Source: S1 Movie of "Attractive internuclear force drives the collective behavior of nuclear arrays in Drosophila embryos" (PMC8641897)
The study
The authors film living Drosophila melanogaster embryos during nuclear cycles (NC) 10 to 14, when nuclei lie near the embryo surface in a shared cytoplasm. They measure how the nuclei are packed and how they move, and use a neural network and simulations to ask what forces act between them.

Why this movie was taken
It shows the automatic segmentation and tracking (TGMM algorithm) on which the measurements rest. The embryo expresses H2Av-GFP, which marks nuclei, and was imaged by light sheet from one angle, undeformed in agarose; about three quarters of it is captured. Images are projections of 3D stacks. Colours are computed, not fluorescent: red means a nucleus is moving left (anterior), green right (posterior), and intensity gives the size of its velocity along the anterior-posterior axis. Anterior is left. Stacks were taken every 20 s; no clock or scale bar is visible in the two frames seen, and the exact span and playback interval are unsure.

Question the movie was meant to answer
Can individual nuclei be followed across the embryo, and how do their arrangement and their direction and speed of movement change over time?

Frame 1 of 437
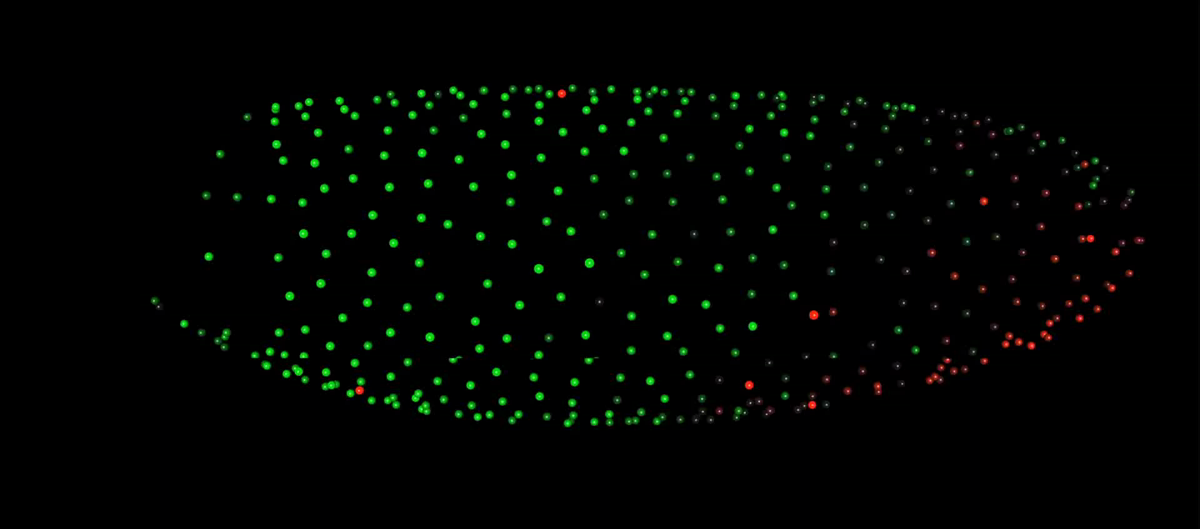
The early fly embryo is a syncytium: its nuclei share one cytoplasm, with no membranes between them, and lie in a layer just under the surface. From other work, each nucleus organises microtubules through its centrosomes and sits beneath an actin cap. These structures, with motors and crosslinkers, keep neighbours apart, while contraction of the actomyosin cortex can drive flows that carry many nuclei together. Nuclei divide nearly synchronously, often in waves, so each cycle roughly doubles their number on a fixed surface and the array must repack. Histone H2Av-GFP let each nucleus be tracked, and the experiment asks how packing and movement reveal the forces between them.

At this moment the array is sparse, with a few hundred nuclei in view, suggesting an early surface cycle, probably NC10 or 11. Over the broad flank nuclei are separated and fairly evenly spaced, without obvious sister pairs, so they are probably between divisions; crowding at the margins comes from projecting a curved surface. Motion is collective: most nuclei in the anterior half move posteriorly, those toward the posterior slow down, and many near the posterior pole move anteriorly. Such convergence suggests shared flow or embryo-wide repacking rather than independent wandering. The few fast nuclei opposing their neighbours may be tracking errors.

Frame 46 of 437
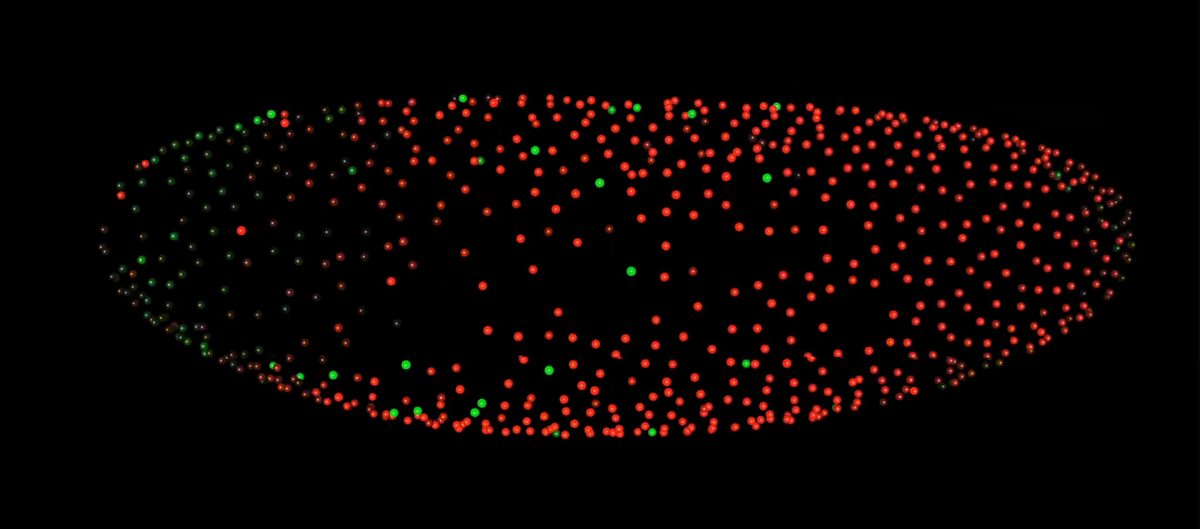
The embryo has gone through a round of nuclear division and is now repacking a denser array. Fast, opposing pairs, as expected for separating sister chromatids, spread backward from the anterior quarter, then appeared near the posterior pole, and the two bands met near the middle. Detected nuclei rose from about 440 to 660. The anterior cap began to fill before this, so new arrivals or recovered detections, not division, first populated it.

The posteriorward drift faded, revived briefly across the middle, and died just before sisters separated. Then most nuclei in the anterior and middle regions moved anteriorly. Posterior nuclei, dividing later, moved toward their own pole before reversing; now they stream anteriorly while the anterior nuclei have almost stopped. The staggered reversal roughly follows the order of division. In other work, mitosis is followed by spindle-driven spreading and a return movement; cortical contraction could also drive flow.

A nucleus-poor patch opened mid-flank as the middle divided, and is still sparse. Nuclei there did not double as expected, so displacement, sinking nuclei or missed detections must hide some of them.

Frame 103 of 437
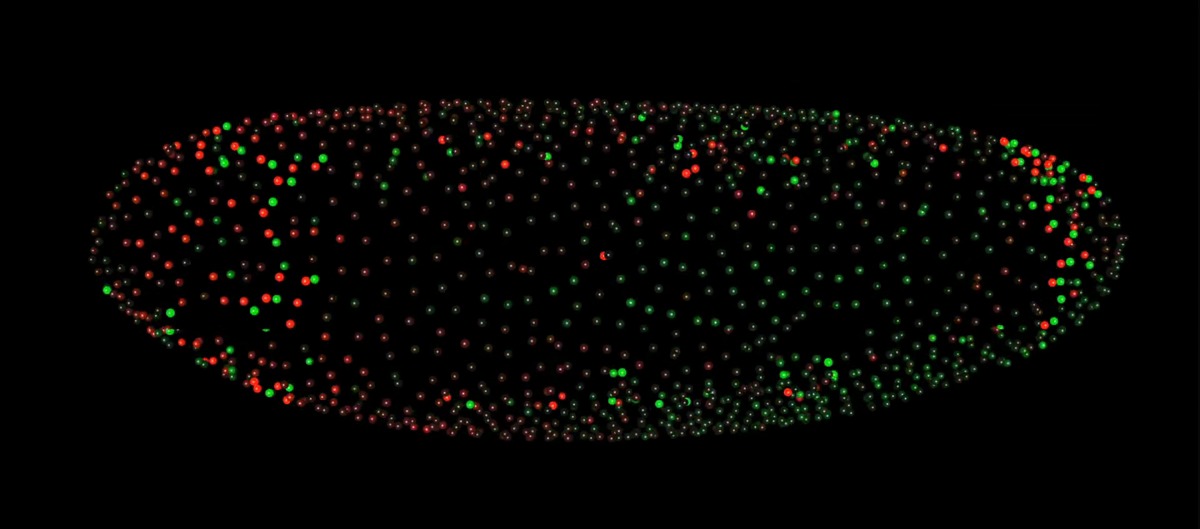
The nuclei have completed their return flow, paused, and are now entering another round of division from both ends of the embryo. Anterior nuclei first reversed toward the middle while posterior ones still streamed anteriorly; the posterior half then slowed as posteriorward movement spread across the middle. The mid-flank gap filled early, while this flow was still strong. Detected nuclei rose by nearly a third over the same period without separating sisters, so recovered detections or nuclei returning to the surface must account for much of the filling, with displacement contributing. The flow then died down to an evenly spaced, nearly still array, probably interphase.

Closely paired nuclei now move rapidly in opposite directions in a band near each pole. In the posterior band, many pairs have the anterior partner moving anteriorly and the posterior one posteriorly, as expected for sister chromatids separating in anaphase. The anterior front began at the pole and has moved inward, while the middle waits. In other work, Cdk1 activity coordinates such mitotic waves. Slow poleward drift in both halves may reflect early cortical flow.

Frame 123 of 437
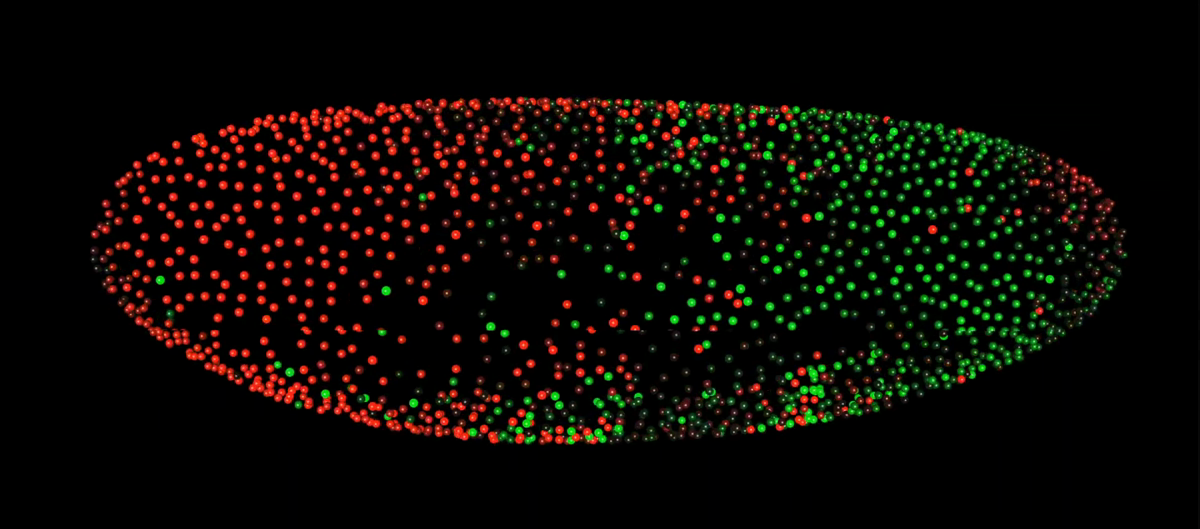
Two waves of division have swept inward from the poles and are meeting near the middle, while the new nuclei behind them move back toward the poles. Each front is a band of fast, opposing pairs, consistent with sister chromatids separating in anaphase. Behind the bands the array is denser, as expected after doubling; some nuclei along the ventral or dorsal margin still look slow, so division there probably lags.

The daughters do not simply settle. Anterior nuclei soon stream together toward their pole; posterior daughters first slow, with mixed directions, then move posteriorly more strongly. Probably the elongating spindles at each front push already divided neighbours away, as in the "yo-yo" movement described in other work, though cortical flow could contribute. Nuclei on the side of the posterior tip away from the lagging margin move anteriorly, against this stream, while those on the other side are almost still. The tip may therefore be compressing or turning unevenly.

Where the opposing streams part, the mid-flank gap has reopened, which favours displacement, though missed detections during mitosis remain possible.

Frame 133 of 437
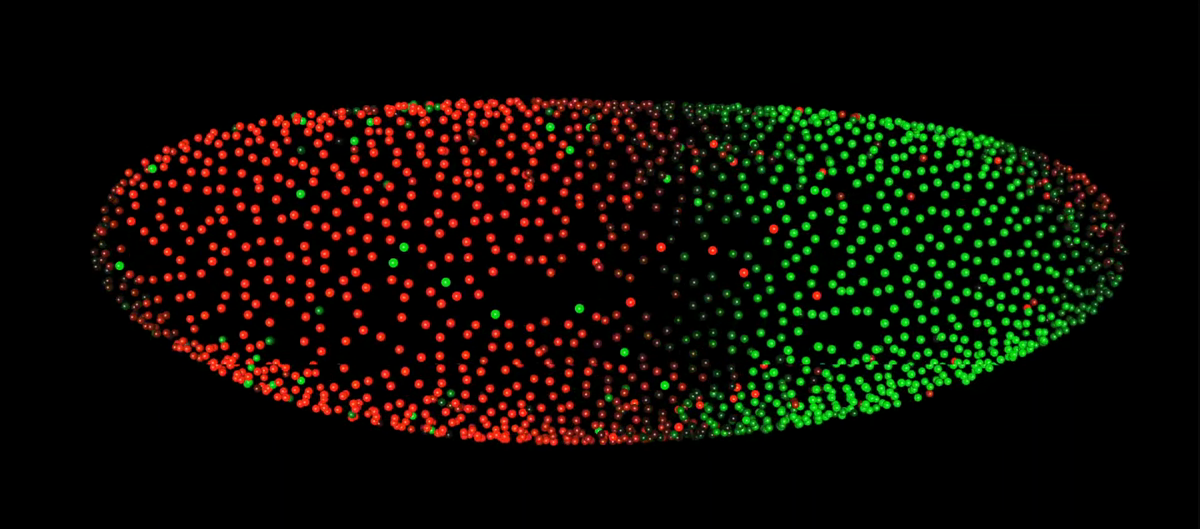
The last divisions have finished across most of the embryo, and the new nuclei now move as two opposing sheets, each toward its own pole. The fast opposing pairs disappear from the middle first, while the lagging margin still holds a few. That margin then joins the posterior stream, which supports the earlier reading that it divided late.

Posteriorward movement strengthens and spreads through most of the posterior half. A narrow band of nearly still nuclei just behind mid-embryo separates the sheets, so the array is being stretched there. Probably the last spindles to elongate pushed outward on neighbours already divided; spreading cortical flow could look the same. Slow nuclei on one side of the posterior tip still move anteriorly against the stream, while those on the late-dividing side now move posteriorly. The tip's nuclei may thus be turning around the pole, as well as being compressed on one side.

The mid-flank gap has narrowed, but its largest remnant lies within the anterior sheet rather than at the divide. This weakens the case that parting streams alone opened it, leaving missed detections more plausible.

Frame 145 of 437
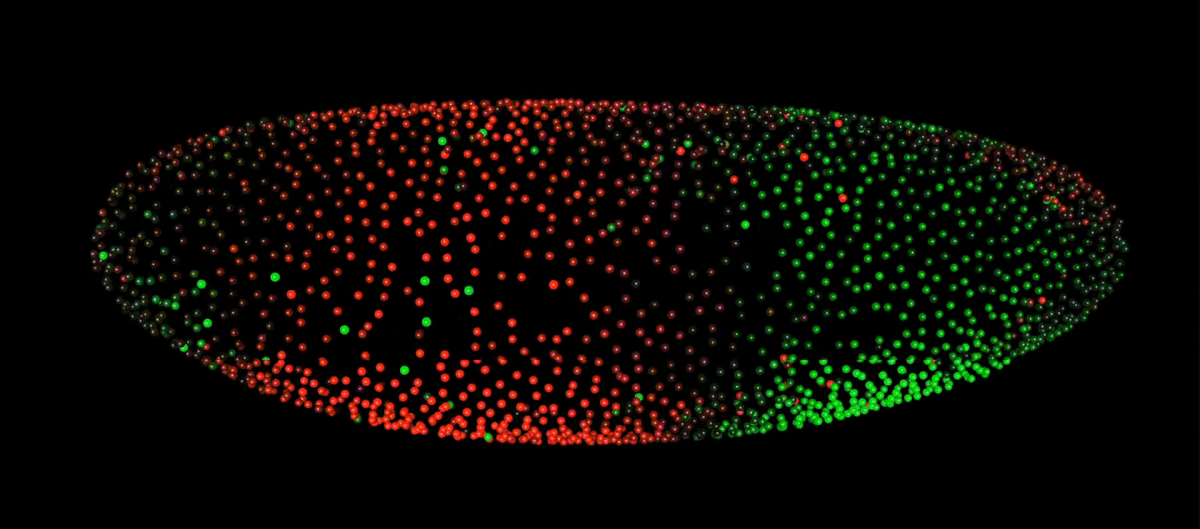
The outward push after division is running out, and the anterior pole is starting to rebound. Anterior nuclei lose speed first at the pole, and the slowing spreads inward. Most there are now nearly still, and some on the side nearer the late-dividing margin have begun to move posteriorly. Nuclei further back still move anteriorly. The posterior sheet keeps its speed longer, then slows across the flank late in the interval, while its late-dividing margin remains fast.

In the anterior half and along that margin, slowing roughly follows the order of division, as expected if spindle elongation drove the spreading and its force fades once spindles disassemble. Probably nuclei crowded toward the anterior pole now push back through their microtubule and actin surroundings, beginning the return leg of the "yo-yo"; relaxation of the actomyosin cortex could produce the same pattern. The near-still divide has shifted slightly posteriorly, so it marks where opposing forces balance rather than a fixed place. Scattered fast nuclei opposing their neighbours are probably tracking errors.

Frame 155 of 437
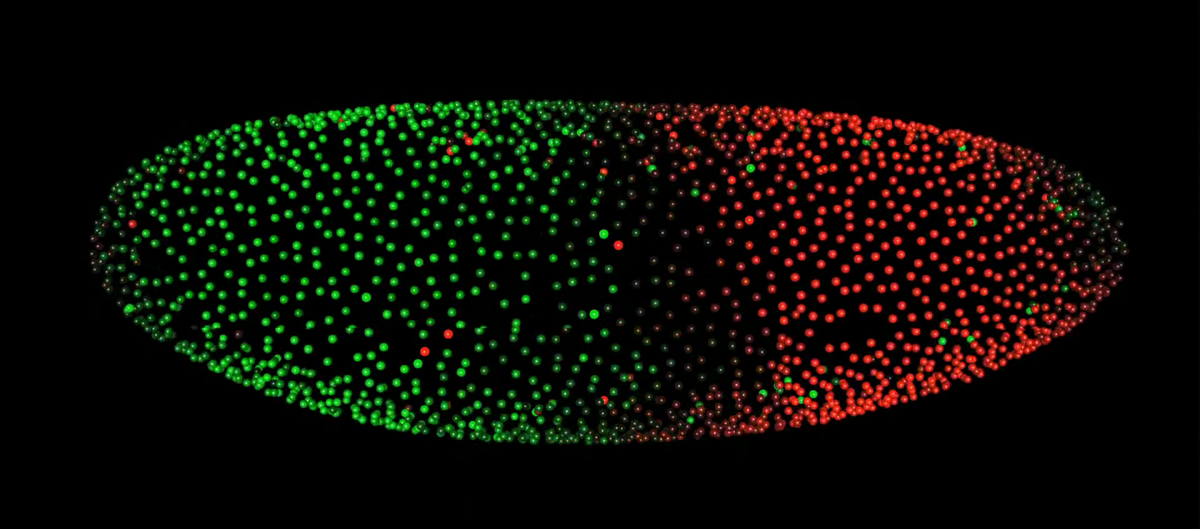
The nuclear array is recoiling: both sheets have reversed and now converge on the middle, the return leg of the "yo-yo". Each region slows almost to rest before turning. Posteriorward movement spreads inward from the anterior pole, while the posterior flank turns anteriorly early and the late-dividing margin turns last in both halves. Turning late where division was late again suggests each region's reversal is timed by its own mitosis. The return then gains speed without new separating pairs, so spindle pushing cannot drive it. Probably actin and microtubules strained during spreading spring back, as other work proposes for actin caps; a changing cortical flow could also contribute.

The sheets meet close to where they parted, as a restoring force would predict. At the posterior tip, nuclei that had moved anteriorly now drift weakly posteriorly, while those on the late-dividing side turn anteriorly. The tip thus reverses its uneven, turning motion as well.

The anterior sheet's gap has largely filled, through return flow or recovered detections. A smaller posterior gap persists beside the late-dividing margin.

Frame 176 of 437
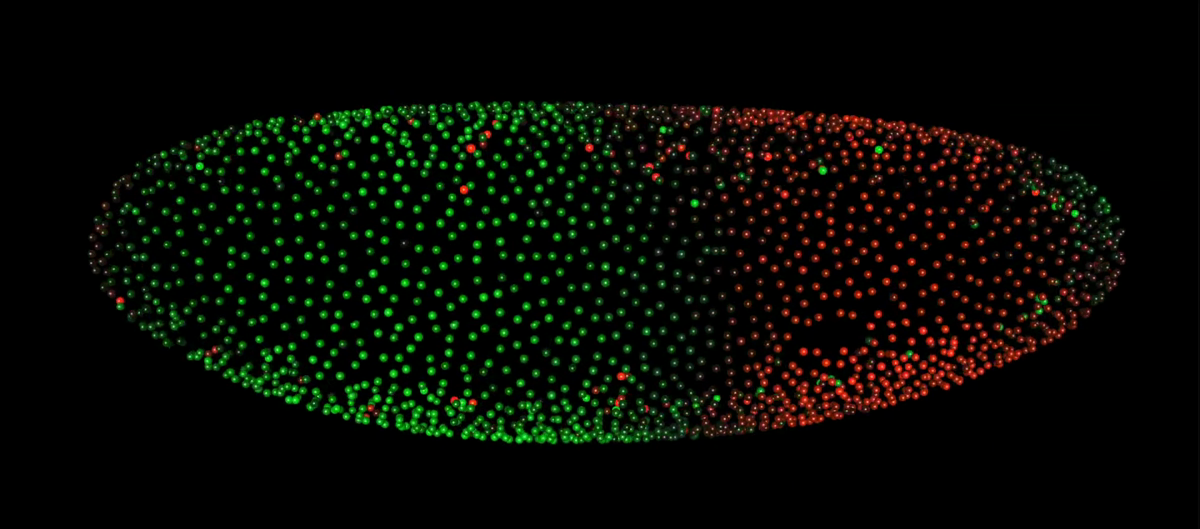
The return flow has run most of its course: the two sheets of nuclei kept converging at speed, then lost momentum late in the interval. Slowing starts toward both poles and spreads inward, while nuclei along the late-dividing margin of the posterior half stay fastest. Again the early-dividing regions lead. No separating sister pairs appear, so the array remains between divisions.

Fading speed is what an elastic recoil in viscous cytoplasm should show: as nuclei regain even spacing, the strain driving them is used up. Probably actin caps and microtubules are relaxing, though a decaying cortical flow would look similar.

The sparse middle fills into an evenly spaced array as nuclei arrive from both sides, which supports displacement there. Across the flank the meeting line shifts posteriorly, so the anterior sheet's return now reaches further. The posterior gap persists within a coherently moving sheet, so it probably reflects locally missing or undetected nuclei rather than parting flows.

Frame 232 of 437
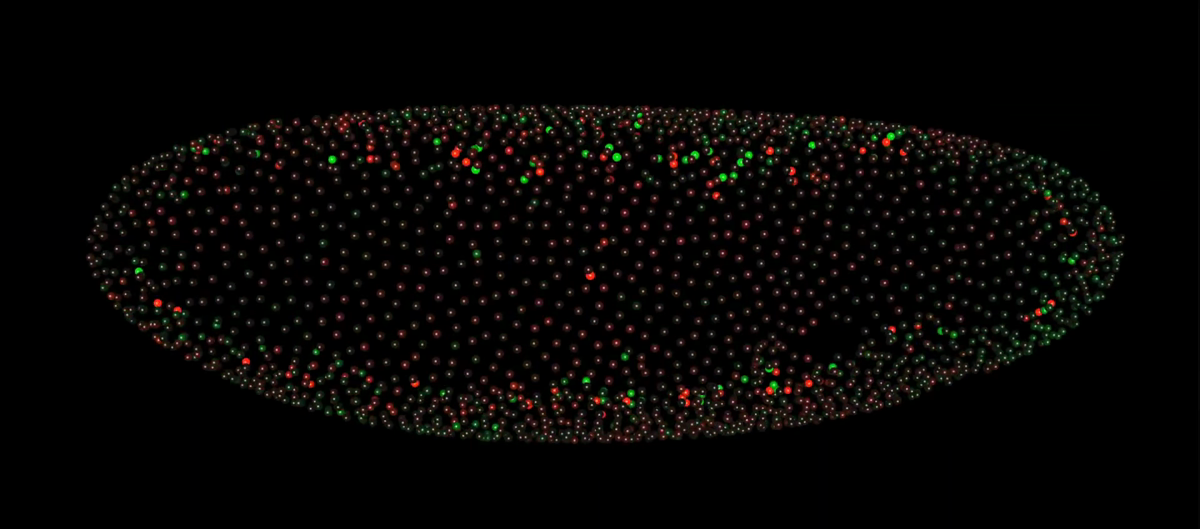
The nuclear array has settled into interphase: the return flow dies away early, leaving nuclei nearly still and evenly spaced across the flank. Speed fades as spacing evens out, as expected if strained actin caps and microtubules have relaxed.

A much weaker motion follows. Anterior nuclei drift anteriorly and posterior ones posteriorly; later the posterior drift fades, and slow anterior drift reaches much of the array except the posterior end. Viscous cytoplasm leaves no inertia for a passive overshoot, so this reversal probably reflects slow cortical or cytoplasmic flow.

No mitotic front appears. Fast nuclei stay scattered along the margins and do not sweep inward, so they are probably tracking errors where the surface curves away. Frames are not evenly spaced in time, but on the clock of the matching speed plots this pause has lasted about 5 min, against under 4 min last time. That fits the known lengthening of successive cycles.

The posterior gap persists in this relaxed array, further favouring missing or undetected nuclei.

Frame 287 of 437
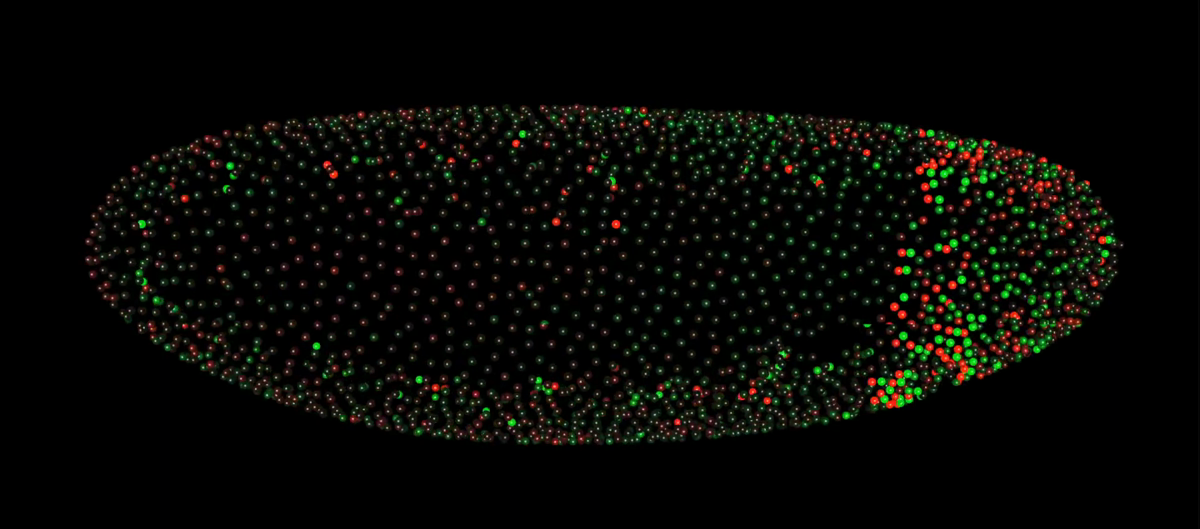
The array has left its pause and is dividing again, with the posterior end first. Paired sister nuclei separate rapidly near the posterior pole, and the front then moves inward across roughly the last quarter of the embryo, slightly ahead along the former late-dividing margin. Last round both poles started close together; now the anterior is still quiet, so the trigger is probably local and set afresh each cycle. In other work, Cdk1 waves begin where the cell-cycle clock runs ahead.

Behind the front, many daughters move posteriorly, but others, especially near the pole, move anteriorly. The stream is not yet organised, as expected while spindles are still pushing.

Before this, a pulse of posteriorward movement began toward the posterior end and travelled forward to mid-embryo, reaching about 3 µm/min, with weak anterior drift behind it. No sister pairs separated there, so elongating spindles cannot explain it. It started from the same end as the later division front and ran two to three minutes ahead of it, so it may mark entry into mitosis, perhaps through a Cdk1-linked change in the cortex or cytoplasm. A travelling pulse argues against simple displacement of the embryo.

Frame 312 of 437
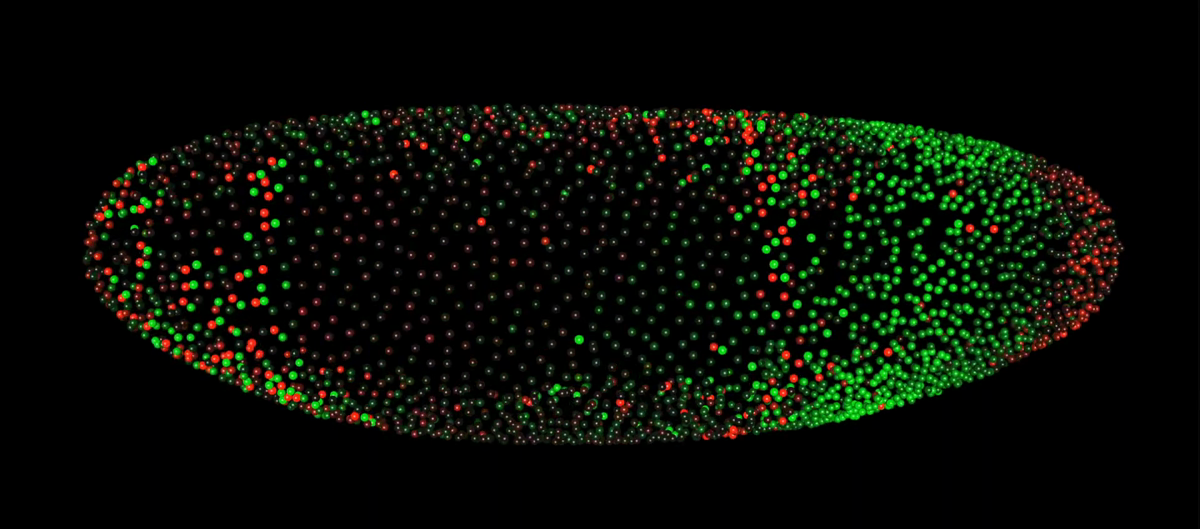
The anterior pole has now joined the division, later than the posterior. Separating pairs appear there midway through the interval, and the front soon crosses roughly the anterior fifth, reaching furthest along the former late-dividing margin. The posterior front keeps moving inward more slowly, while the middle waits nearly still. In other work, Cdk1 waves set such timing, so the unequal starts probably reflect local differences in how soon each pole's cell-cycle clock is ready.

Behind the posterior front, mixed daughter motion becomes an organised posteriorward stream. It begins along the margins, then spreads across the flank and speeds up. Nuclei just behind the front remain slow or move weakly anteriorly, and the strongest motion lies further back, where sister separation is over. Local spindle pushing alone therefore seems insufficient; delayed force transmission or cortical flow probably contributes. Tip nuclei again move anteriorly, more strongly as the stream grows and this time on both sides, so the array is probably compressing where they meet.

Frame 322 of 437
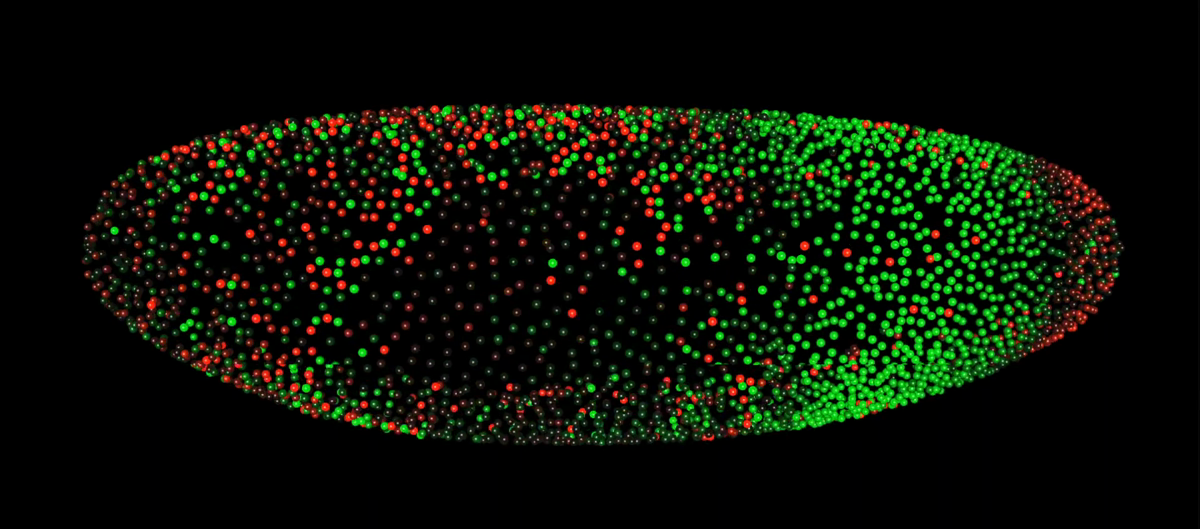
The two division waves are closing on the middle, and they join first along the margin opposite the one that lagged last round. Fast, separating sisters now run almost unbroken along that margin, while the mid-flank and the middle of the former late-dividing margin remain mostly slow. This frame shows that late margin at a slightly earlier moment than the rest, so its lag is shorter than it looks. Its early lead near the poles still did not carry to the middle, so regional timing probably changes as the waves advance. Both fronts lie obliquely across the flank, as expected if Cdk1 waves, described in other work, travel ahead where the cytoplasm is readier for mitosis.

Behind the posterior front the posteriorward stream strengthens and extends toward mid-embryo, but nuclei nearest the front still move in mixed directions. Anterior daughters near the pole have already slowed without forming a comparable stream. Both suggest that collective motion trails sister separation, probably because many spindles' pushes must add up through the shared cytoplasm, or because cortical flow follows mitosis. Tip nuclei still oppose the posterior stream.

